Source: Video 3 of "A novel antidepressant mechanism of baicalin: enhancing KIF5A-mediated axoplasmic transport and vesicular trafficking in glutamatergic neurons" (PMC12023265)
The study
The authors test whether baicalin, a plant flavonoid, affects axoplasmic transport, using chronically stressed mice and cultured HT22 mouse hippocampal neuronal cells treated with the stress hormone corticosterone (CORT).

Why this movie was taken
It is one of a set of live recordings of vesicles in HT22 cells. The file has no caption or label. The set covers control, CORT and CORT plus baicalin cells; from file order this is probably CORT plus baicalin (20 µM CORT and 4 µM baicalin, 24 h), but this is unsure. Cells were stained with 4 µM FM1-43 for 2 min and washed. Green is FM1-43, a fluorescent dye that labels vesicle membranes. Single panel, inverted fluorescence microscope, 455 nm excitation filter. The methods give 1 min of continuous imaging; the figure legend says 30 s was sped up to 5 s. No clock or scale bar is visible in the frames supplied.

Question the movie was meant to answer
Do the labelled vesicles move in cells under this treatment, and if so where, in which direction and how fast?

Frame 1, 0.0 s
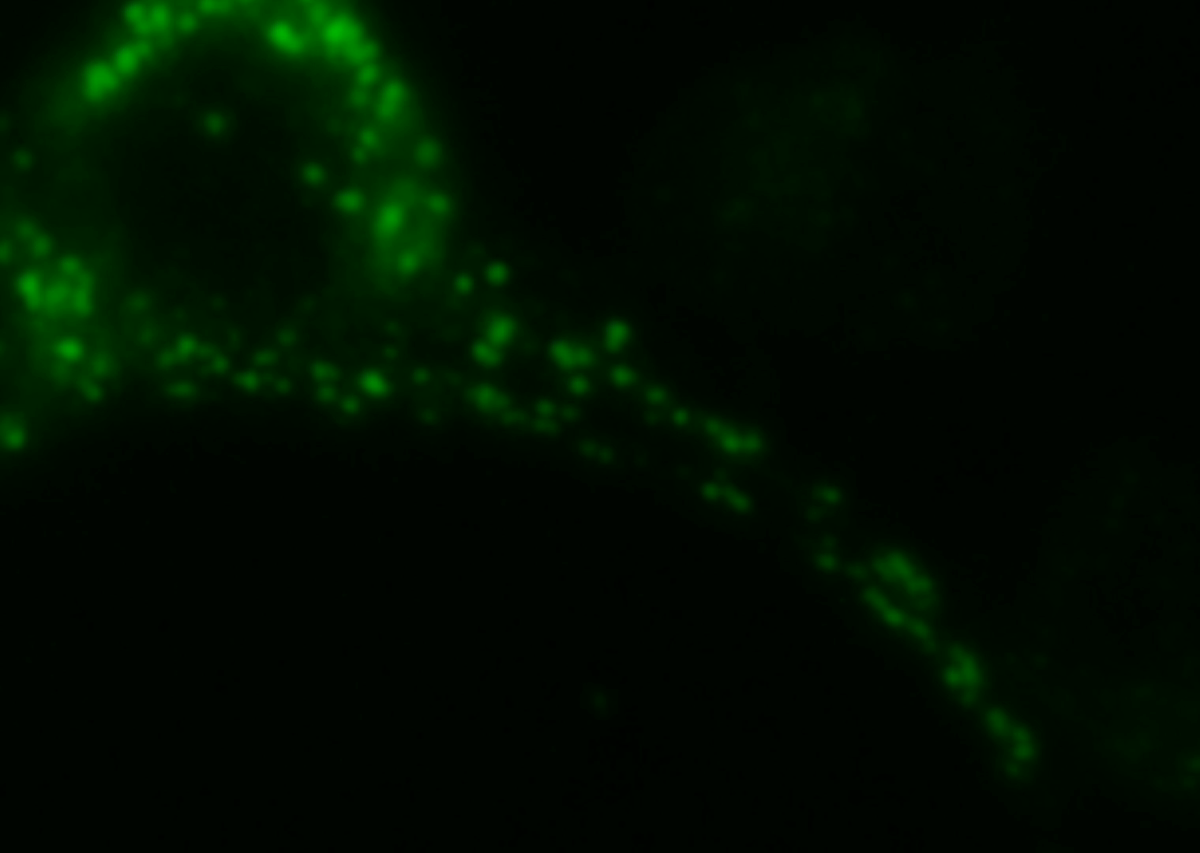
An HT22 hippocampal cell has taken FM1-43 into its endomembrane system and holds it in many discrete puncta, in the cell body and along one tapering process. FM1-43 inserts into the outer leaflet of the plasma membrane and enters by endocytosis, and washing strips most of what stays on the surface, so the puncta are probably endosomes and their later products, perhaps lysosomes, rather than synaptic vesicles specifically. In neurons, kinesins generally carry such cargo toward microtubule plus ends and dynein toward minus ends, with pauses and reversals. HT22 cells are an immortalised line, so this process is axon-like at best, and its microtubule polarity is not shown here.

The organelles crowd around a large, dye-poor region that is probably the nucleus; the few puncta over it likely lie above or below it. From the base of the process they spread into roughly two rows, then gather in clusters separated by sparser stretches toward the far end. Neighbouring cells are barely labelled, so dye loading varies between cells.

The experiment asks whether this cargo moves under treatment, probably CORT plus baicalin. Vesicles have reached or formed in the process, but one frame cannot tell travelling cargo from stalled cargo, nor give its direction.

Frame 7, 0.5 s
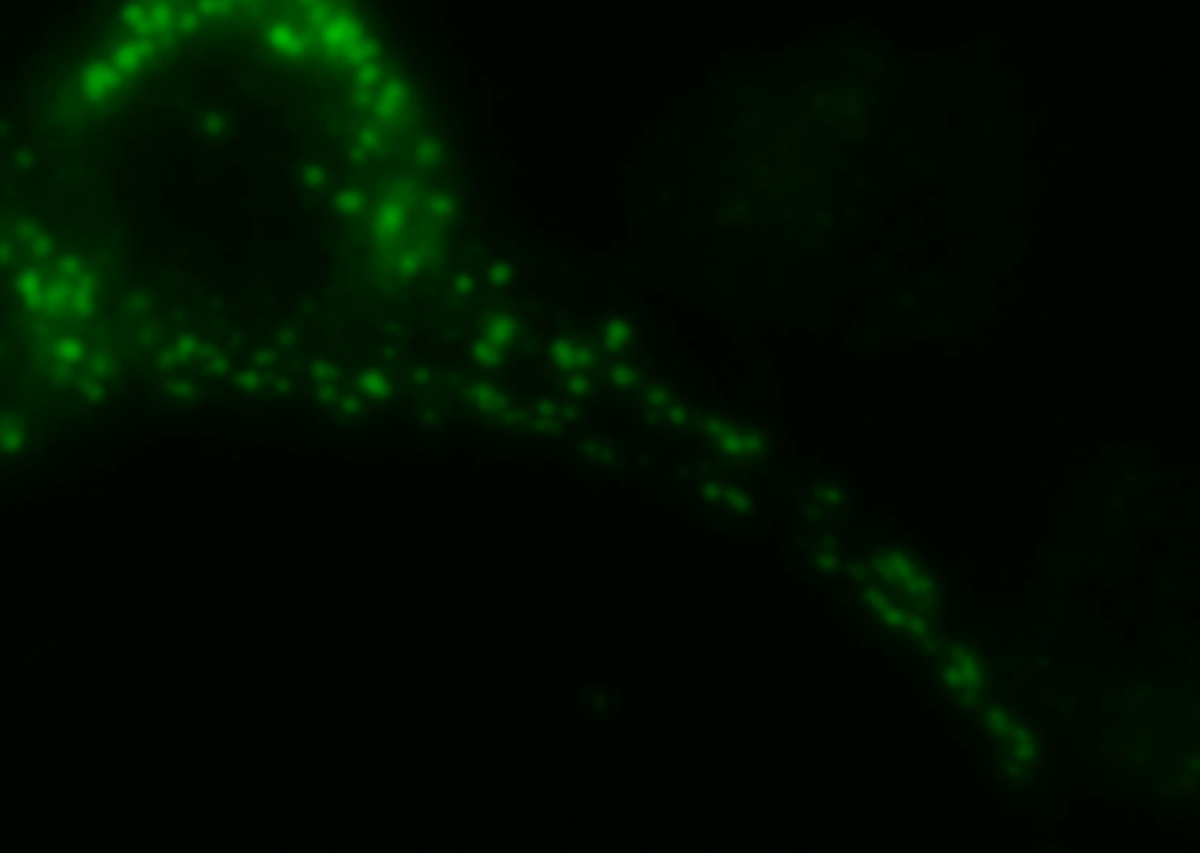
Most FM1-43-labelled organelles hold their places over this interval, but one very dim organelle in the sparse middle of the process moves about its own width toward the cell body. Bright puncta beside the nucleus and clusters along the process keep the same neighbours and spacing; a few, such as the isolated one near the base of the process, shift by much less than their width.

The stillness of the bright pool probably means that most organelles are paused, tethered to cytoskeleton or other membranes, or confined by crowding. It does not show that transport is blocked: in motor neuron axons, lysosomes are largely stationary and only some move, in both directions, while signalling endosomes run at about 1.5 µm/s (PMC7054680). The dim organelle is probably small or lightly loaded, so a motor might move it more freely than its bright neighbours. A single displacement cannot show a sustained run, and without a scale or clock it gives no speed.

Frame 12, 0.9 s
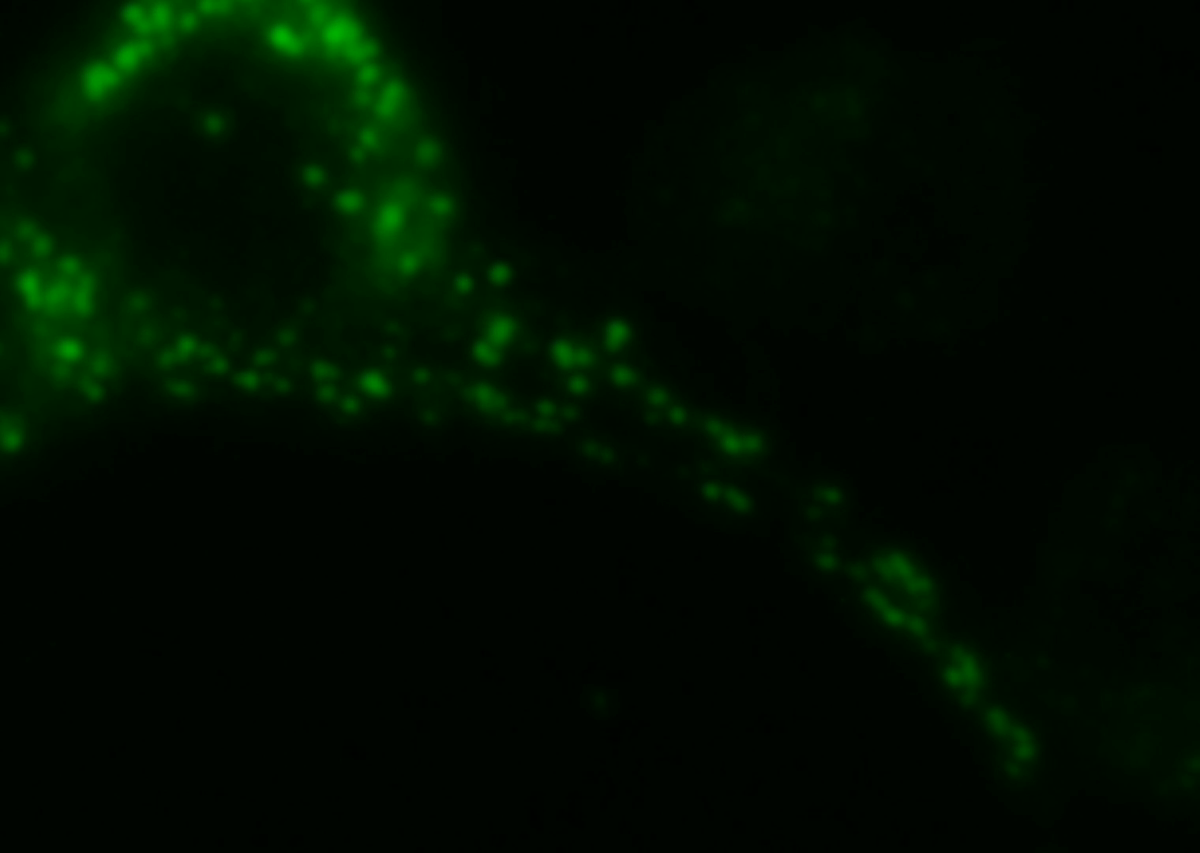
The FM1-43-labelled organelles did not visibly change: the bright clusters and the dim organelle that had just shifted toward the cell body all keep their places. Even closely spaced neighbours in the middle of the process keep their separations.

Every organelle, bright or dim, is still at once and without jitter. Separate cargoes have no reason to stop together, so playback is probably holding a single camera exposure here and little or no cell time passes. This stillness therefore adds nothing to the case for pausing or anchoring, and sets no limit on speed. It cannot be assigned to CORT or baicalin either.

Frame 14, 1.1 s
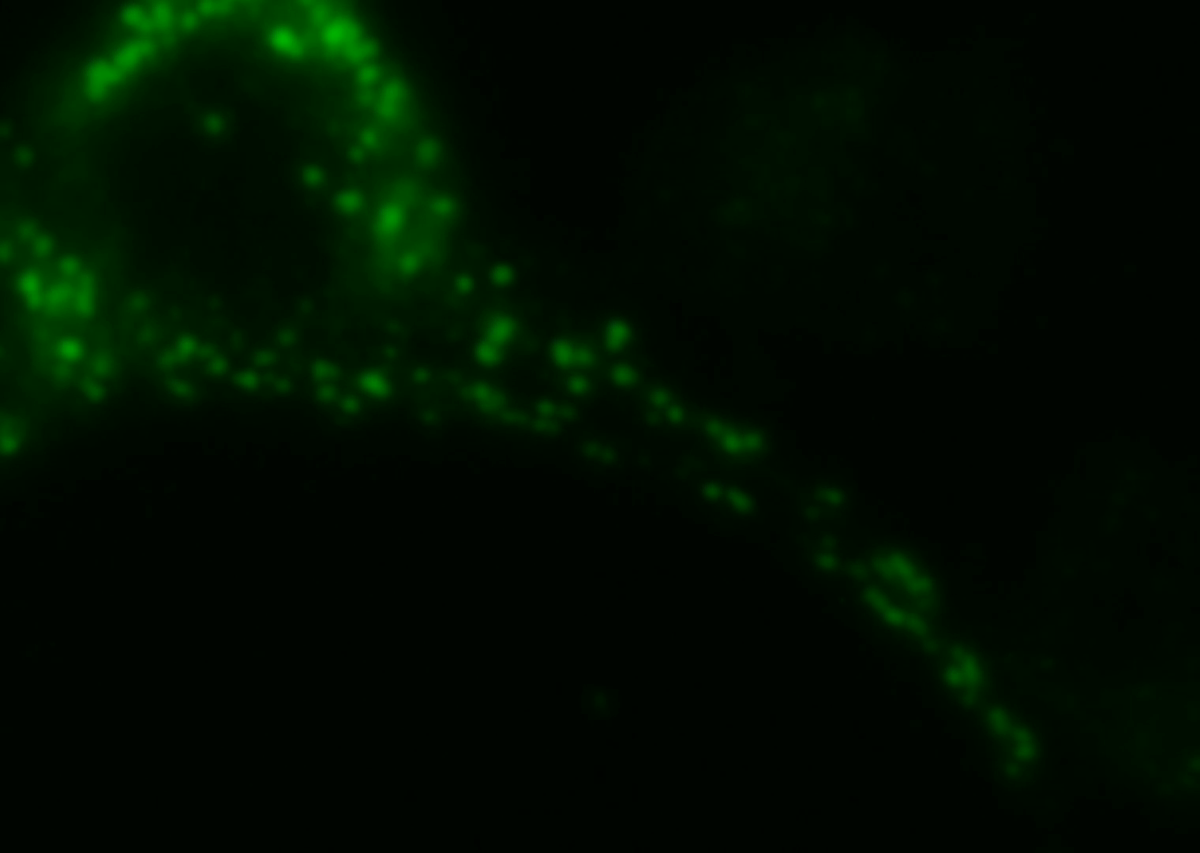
The dim FM1-43-labelled organelle in the sparse middle of the process moves again toward the cell body, by about another of its own widths, and comes up beside a second dim punctum. It is stretched along its path, as expected if it moved during the exposure. Two successive displacements in one direction fit motor-driven transport better than wobble on a tether; whether dynein or kinesin drives it depends on microtubule polarity, which is not shown here.

The bright pool stays put: the puncta beneath the nucleus keep their arrangement and the far clusters stay separate. The isolated punctum at the base of the process edges outward by a small fraction of its width, as in the first interval.

No individual punctum abruptly loses its dye. FM1-43 leaves a membrane when a vesicle fuses with the cell surface, so there is no sign of release here. None of this says whether treatment is the cause.

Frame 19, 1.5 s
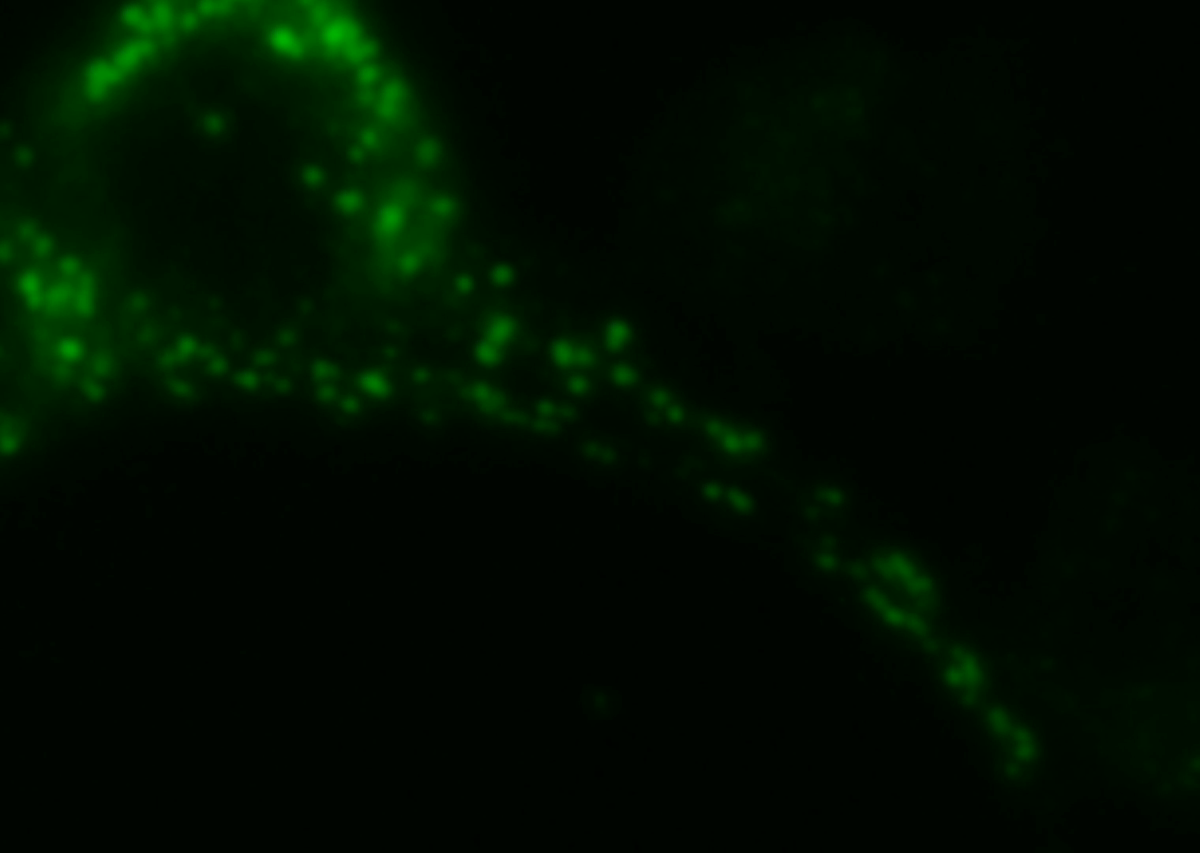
The FM1-43-labelled organelles did not visibly change, with no run, merger, split or loss of dye in the cell body or the process. The puncta over and beneath the nucleus, the paired rows, and the dim organelle now beside its neighbour in the middle of the process keep their arrangement.

Even random jitter is missing, and the dim organelle that was moving stops together with everything else. An organelle loose in cytoplasm should wander at least slightly, so this is better explained by playback repeating one exposure than by firm tethering. Little or no cell time has probably passed, and the interval says nothing about anchoring, transport failure or treatment.

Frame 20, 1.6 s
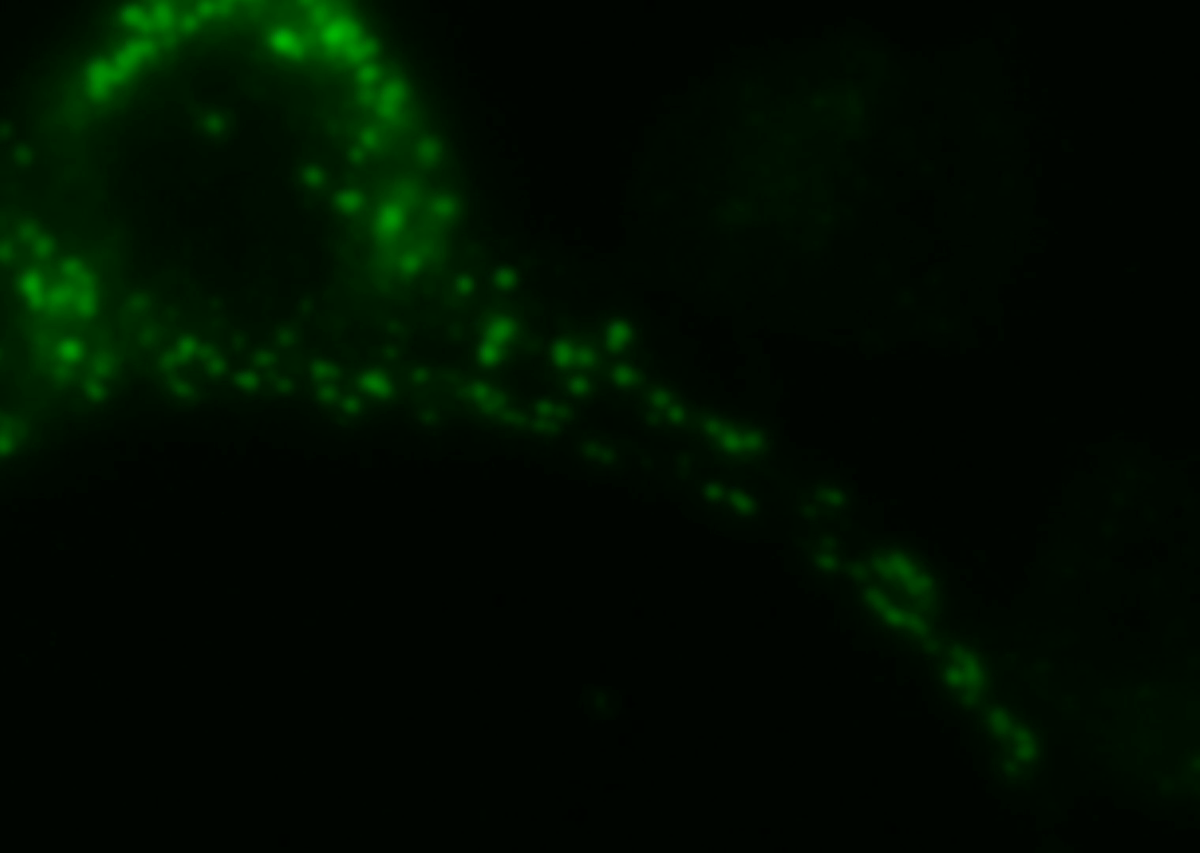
The isolated FM1-43-labelled organelle at the base of the process shifts outward by about a third of its width while its closest neighbour holds position, its third small displacement in the same direction. The whole cell or stage drifting would have carried the neighbour too, so this organelle moves on its own. A motor pulling slowly and intermittently would give such a sequence; a slow wobble on a long tether is still possible.

In the sparse middle of the process, the dim organelle that had travelled toward the cell body now moves only by a fraction of its width and lies against a second dim one, so its run has slowed or stopped there. It may have docked or simply overlap its neighbour at this resolution. The bright organelles under the nucleus and in the far clusters keep their spacing, so most of the pool is still paused or confined. A treatment effect cannot be judged.

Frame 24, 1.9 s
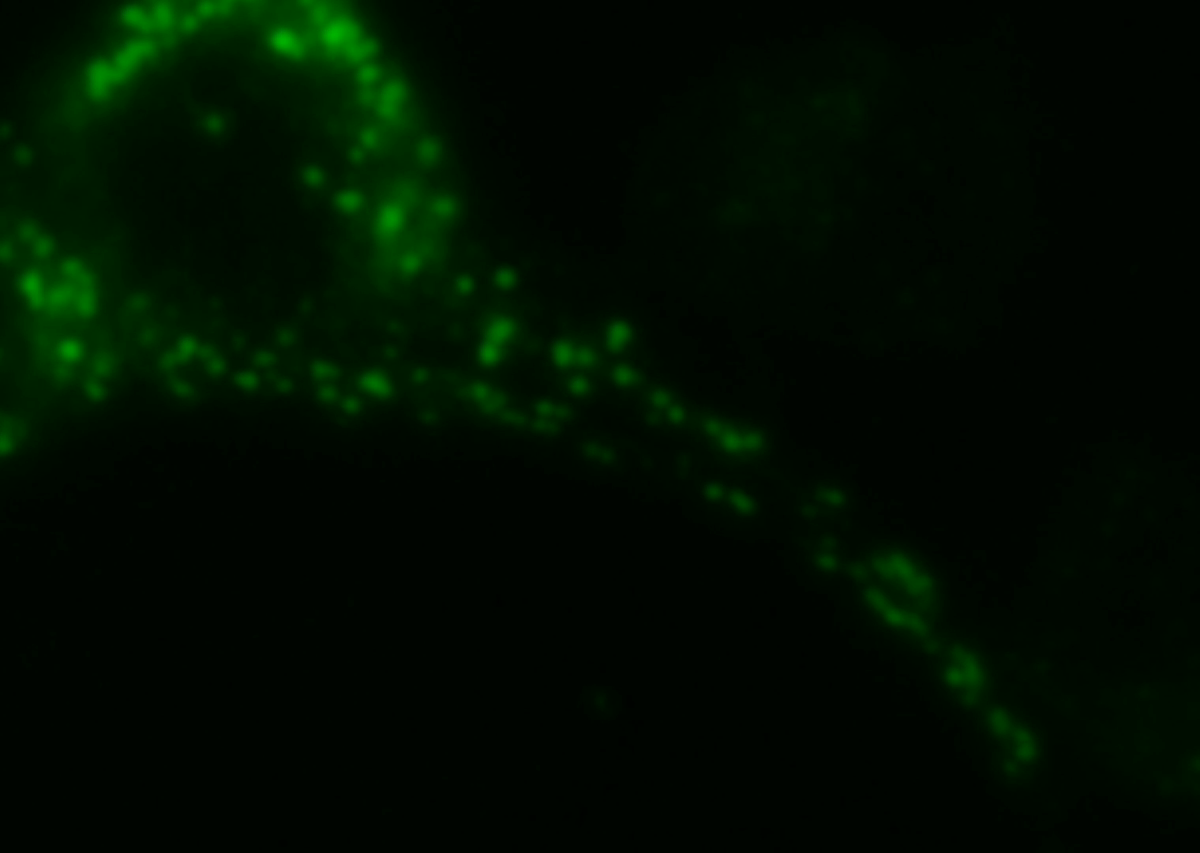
The FM1-43-labelled organelles did not visibly change: those around the nucleus and along the process keep their positions, neighbours and dye. The isolated punctum at the base of the process stays exactly where its last outward shift left it, and the dim pair in the middle of the process also stays together.

As in the other wholly still intervals, playback is probably repeating one exposure, so the punctum has had little or no time to go on or to return. Its series of outward shifts is neither strengthened nor weakened, and the stillness of the rest, including the punctum lying over the nucleus, does not show that anything holds them. Treatment cannot be named as a cause of it.

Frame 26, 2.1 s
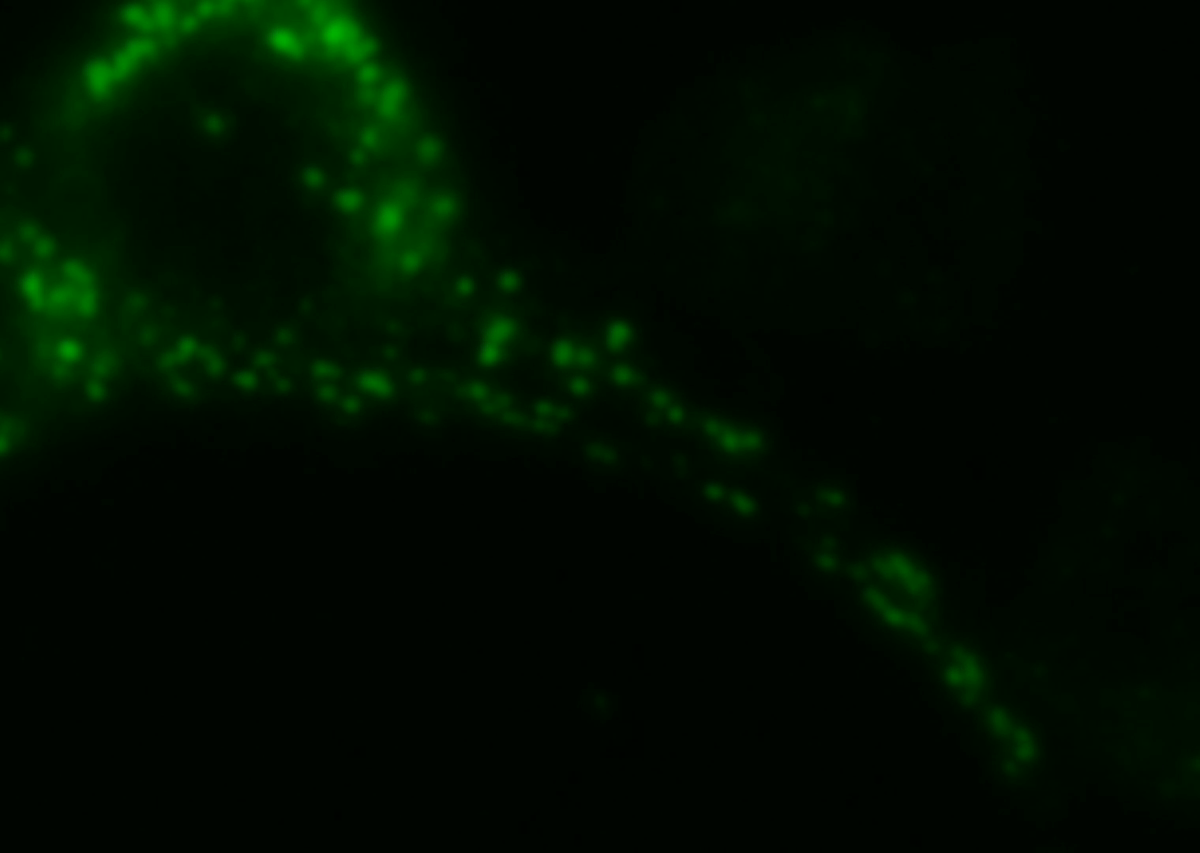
Most FM1-43-labelled organelles stay where they were, but a few make small, independent displacements. The isolated punctum at the base of the process moves outward again, by roughly a quarter of its width, while its nearest neighbour barely shifts. A faint organelle just short of the far clusters moves toward the cell body by about a third of its width, and fainter ones along the lower edge also shift slightly inward. Opposite movements among stationary neighbours rule out drift of the whole cell or stage as the only cause.

The isolated punctum has now moved the same way at each new exposure, which favours slow motor pulling over random wobble; kinesin and dynein can both act on such cargo. The inward shifts are less certain, being smaller in number. So far no bright organelle has travelled far, and neither net transport nor a treatment effect is shown.

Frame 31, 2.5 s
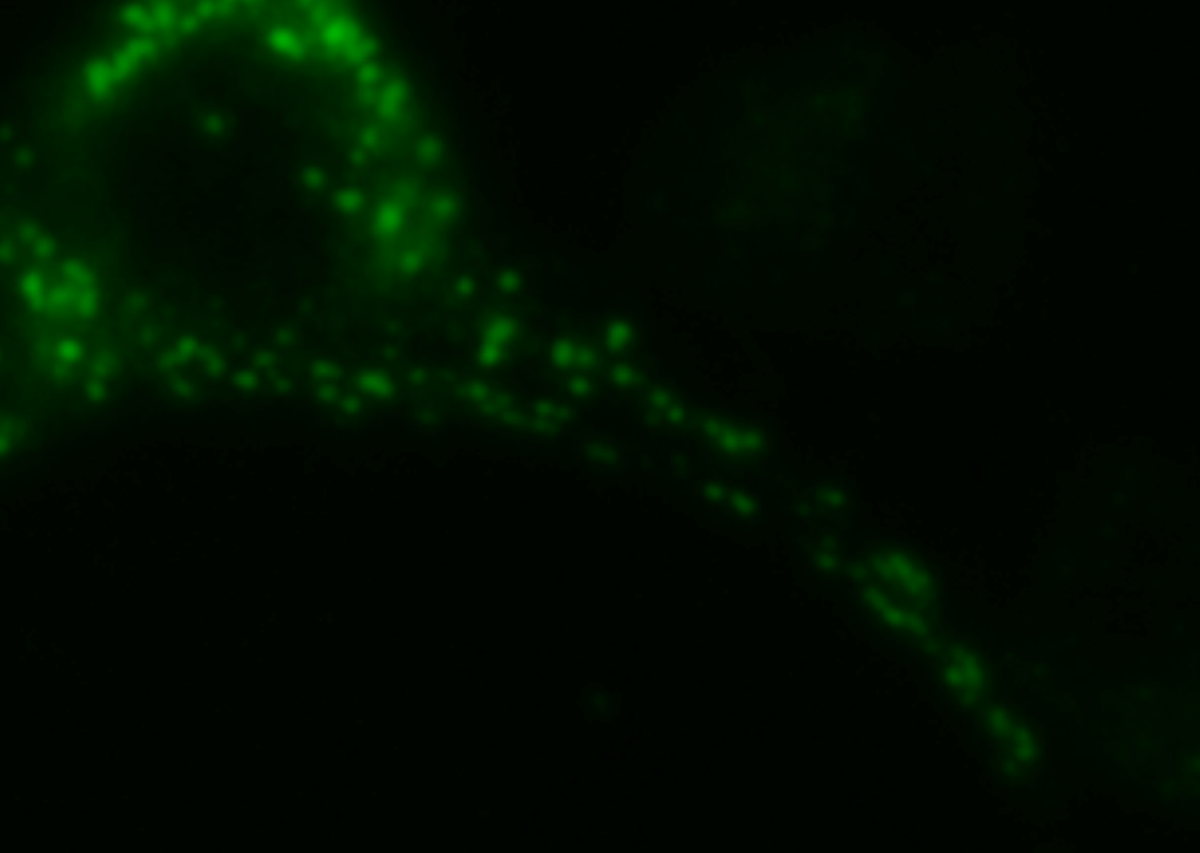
The FM1-43-labelled organelles did not visibly change. The isolated punctum at the base of the process holds the position it reached in its outward steps, the faint organelle just short of the far clusters also stays where it had shifted, and the clusters around the nucleus and farther along the process keep their spacing and dye.

Organelles that had moved in opposite directions all became still together, with hardly any jitter. Independent cargoes would not be expected to pause in step, so this favours playback repeating one camera exposure. If so, little or no cell time passed here. The stillness does not count against a slow outward run of the isolated punctum, and adds nothing to the case for anchoring or for a treatment effect.

